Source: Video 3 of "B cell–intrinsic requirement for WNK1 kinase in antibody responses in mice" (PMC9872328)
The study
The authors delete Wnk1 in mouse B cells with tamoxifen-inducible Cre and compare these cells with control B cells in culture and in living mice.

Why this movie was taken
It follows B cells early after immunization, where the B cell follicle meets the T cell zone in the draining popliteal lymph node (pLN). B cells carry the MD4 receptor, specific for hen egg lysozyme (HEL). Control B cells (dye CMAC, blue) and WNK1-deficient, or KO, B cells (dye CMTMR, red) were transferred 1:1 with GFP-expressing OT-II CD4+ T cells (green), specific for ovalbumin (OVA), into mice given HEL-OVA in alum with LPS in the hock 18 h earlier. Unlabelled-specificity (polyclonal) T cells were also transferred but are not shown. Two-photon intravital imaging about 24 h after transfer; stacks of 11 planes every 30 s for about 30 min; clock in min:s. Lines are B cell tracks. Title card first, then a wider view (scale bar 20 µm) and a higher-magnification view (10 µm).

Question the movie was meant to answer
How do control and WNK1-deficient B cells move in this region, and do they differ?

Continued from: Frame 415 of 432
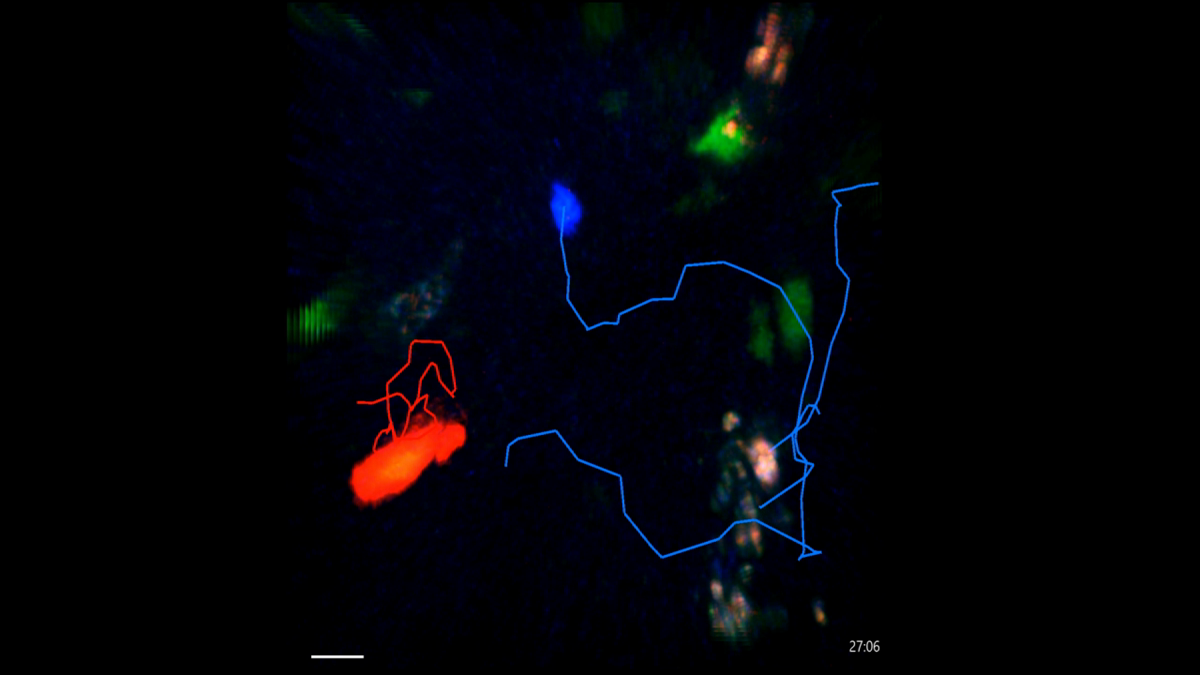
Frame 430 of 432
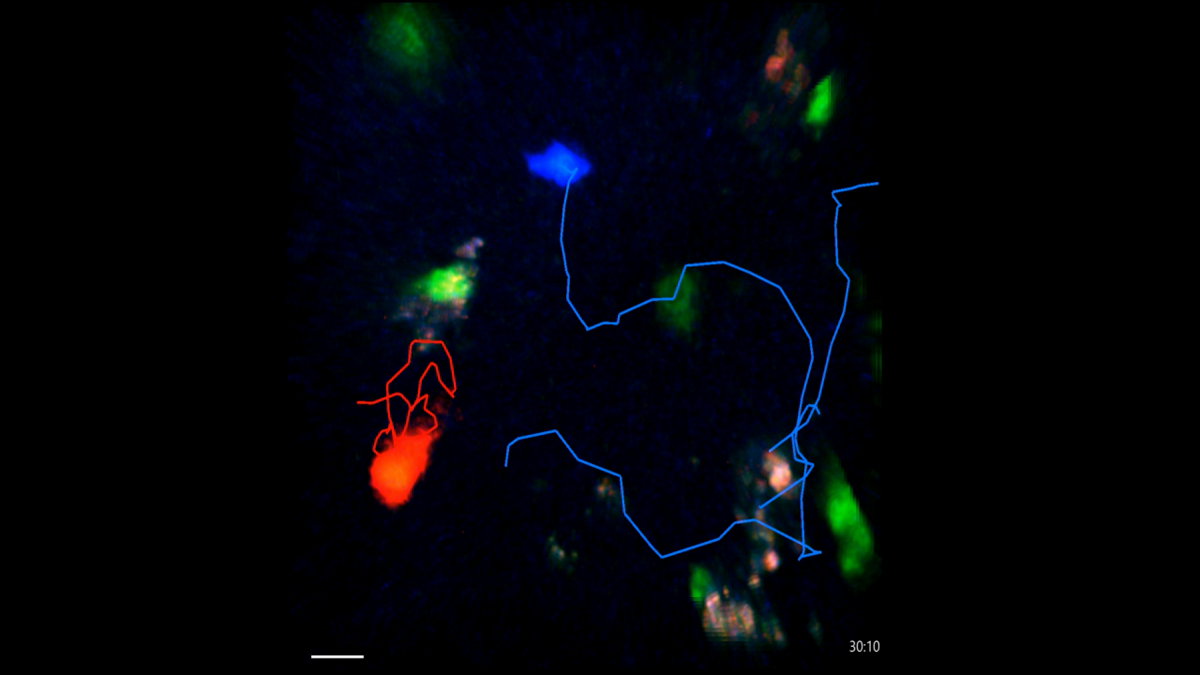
The WNK1-deficient cell ends in place: its body shifted only about 2 µm in 3 min, although it shortened from its outer end and rounded. Its lobe was gone by 27:36 as the neighbouring autofluorescent cell brightened again, so my suggestion that it might begin a reversal is not supported; a depth shift or brief bleb is likelier. The control advanced about 8 µm by 28:07, then stopped and kept reshaping, so pausing is not specific to WNK1 loss.

The OT-II cell near the deficient cell crawled roughly 15–18 µm/min, then halted over the autofluorescent cell from 28:38 to 30:10, perhaps sampling it for antigen, though depth overlap is possible. Neither B cell has a T cell visibly attached.

Over the half hour, the deficient cell averaged about 4 µm/min and stayed within about 25 µm, while the two most mobile controls mixed pauses with long runs. That fits WNK1 supporting sustained displacement, perhaps through leading-edge ion and water entry or integrin restraint. In WNK1-deficient T cells, blocking integrins slowed migration further, so excess adhesion did not explain their slowness there [PMC10700356]. One deficient cell cannot distinguish these mechanisms or establish the population difference.

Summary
At the border between follicle and T cell zone, B cells that have captured antigen seek T cell help by crawling, sampling and sometimes pairing with OT-II cells. The close view enlarges the wide-view recording, since clocks, tracks and cell shapes match throughout. Controls varied widely. One covered over 200 µm in about 26 min (8–9 µm/min overall), including about 70 µm between 5:07 and 10:13 (about 14 µm/min), a pause until 13:48 and another run at about 13 µm/min near 16–18 min. A second averaged nearly 8 µm/min. Four others, most among or holding T cells, averaged only about 3–5 µm/min. Some controls led T cells, one from 11:46 to 19:26 and another from about 20:27 through an OT-II cluster, still with a T cell behind it in the wide view to about 28:07. Such shared movement supports cognate pairing. Other contacts ended quickly, as in scanning.

The WNK1-deficient cell kept protruding, stretching and reversing at about 4 µm/min, with bursts of about 9 µm in a minute (8:11–9:12, 13:18–14:19). T cells met it at about 2:03–2:33, 8:41–11:46 and 19:26–22:30, but none stayed. It remained slow without them, and its half-hour path of roughly 125 µm folded into about 25 µm.

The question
Partly. Two controls travelled much farther and about twice as fast, whereas the deficient cell stayed within about 25 µm, turning back repeatedly (wide view, frames 123–209; close view, frames 339–430). Its slowness outside T cell contact (frames 310, 404, 430) favours a cell-intrinsic defect in sustained displacement rather than loss of motility: it still polarized and moved in bursts. However, its mean speed matches the four slower controls, one of which was equally compact, so the genotypes overlap. Essentially one deficient cell was followed; a second appeared only at the field edge. Dye effects, depth changes and 2–3 µm of tissue shift also remain. The short T cell contacts may not be typical, since Video 4 of this study marks a deficient B cell touching OT-II cells at widely spaced times. The movie illustrates a difference but cannot establish it for the population.

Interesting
1. Several controls and an OT-II cell used the same gap beside autofluorescent cells (frames 177, 361–380). Stroma or macrophages may channel traffic there. Moderately sure of the shared route, unsure of its cause. Test: label stroma and macrophages, and compare routes with randomized tracks.

2. The deficient cell often stretched before its body moved, and its fringed end sometimes led and sometimes trailed (frames 310, 354–380). Protrusion may be poorly coupled to rear release, through weak water-driven advance or excess adhesion; in WNK1-deficient T cells, excess adhesion did not account for slow migration [PMC10700356]. Low confidence, from one cell. Test: image F-actin and uropod markers in many cells, with integrin blockade or active OXSR1.

3. A control entered an OT-II cluster with one T cell behind it and emerged with T cells at its rear (frames 385–404). T cells may compete for a presenting B cell, exchanging partners. Low confidence, because the cells merged. Test: mix differently labelled OT-II cells and report calcium during contacts.

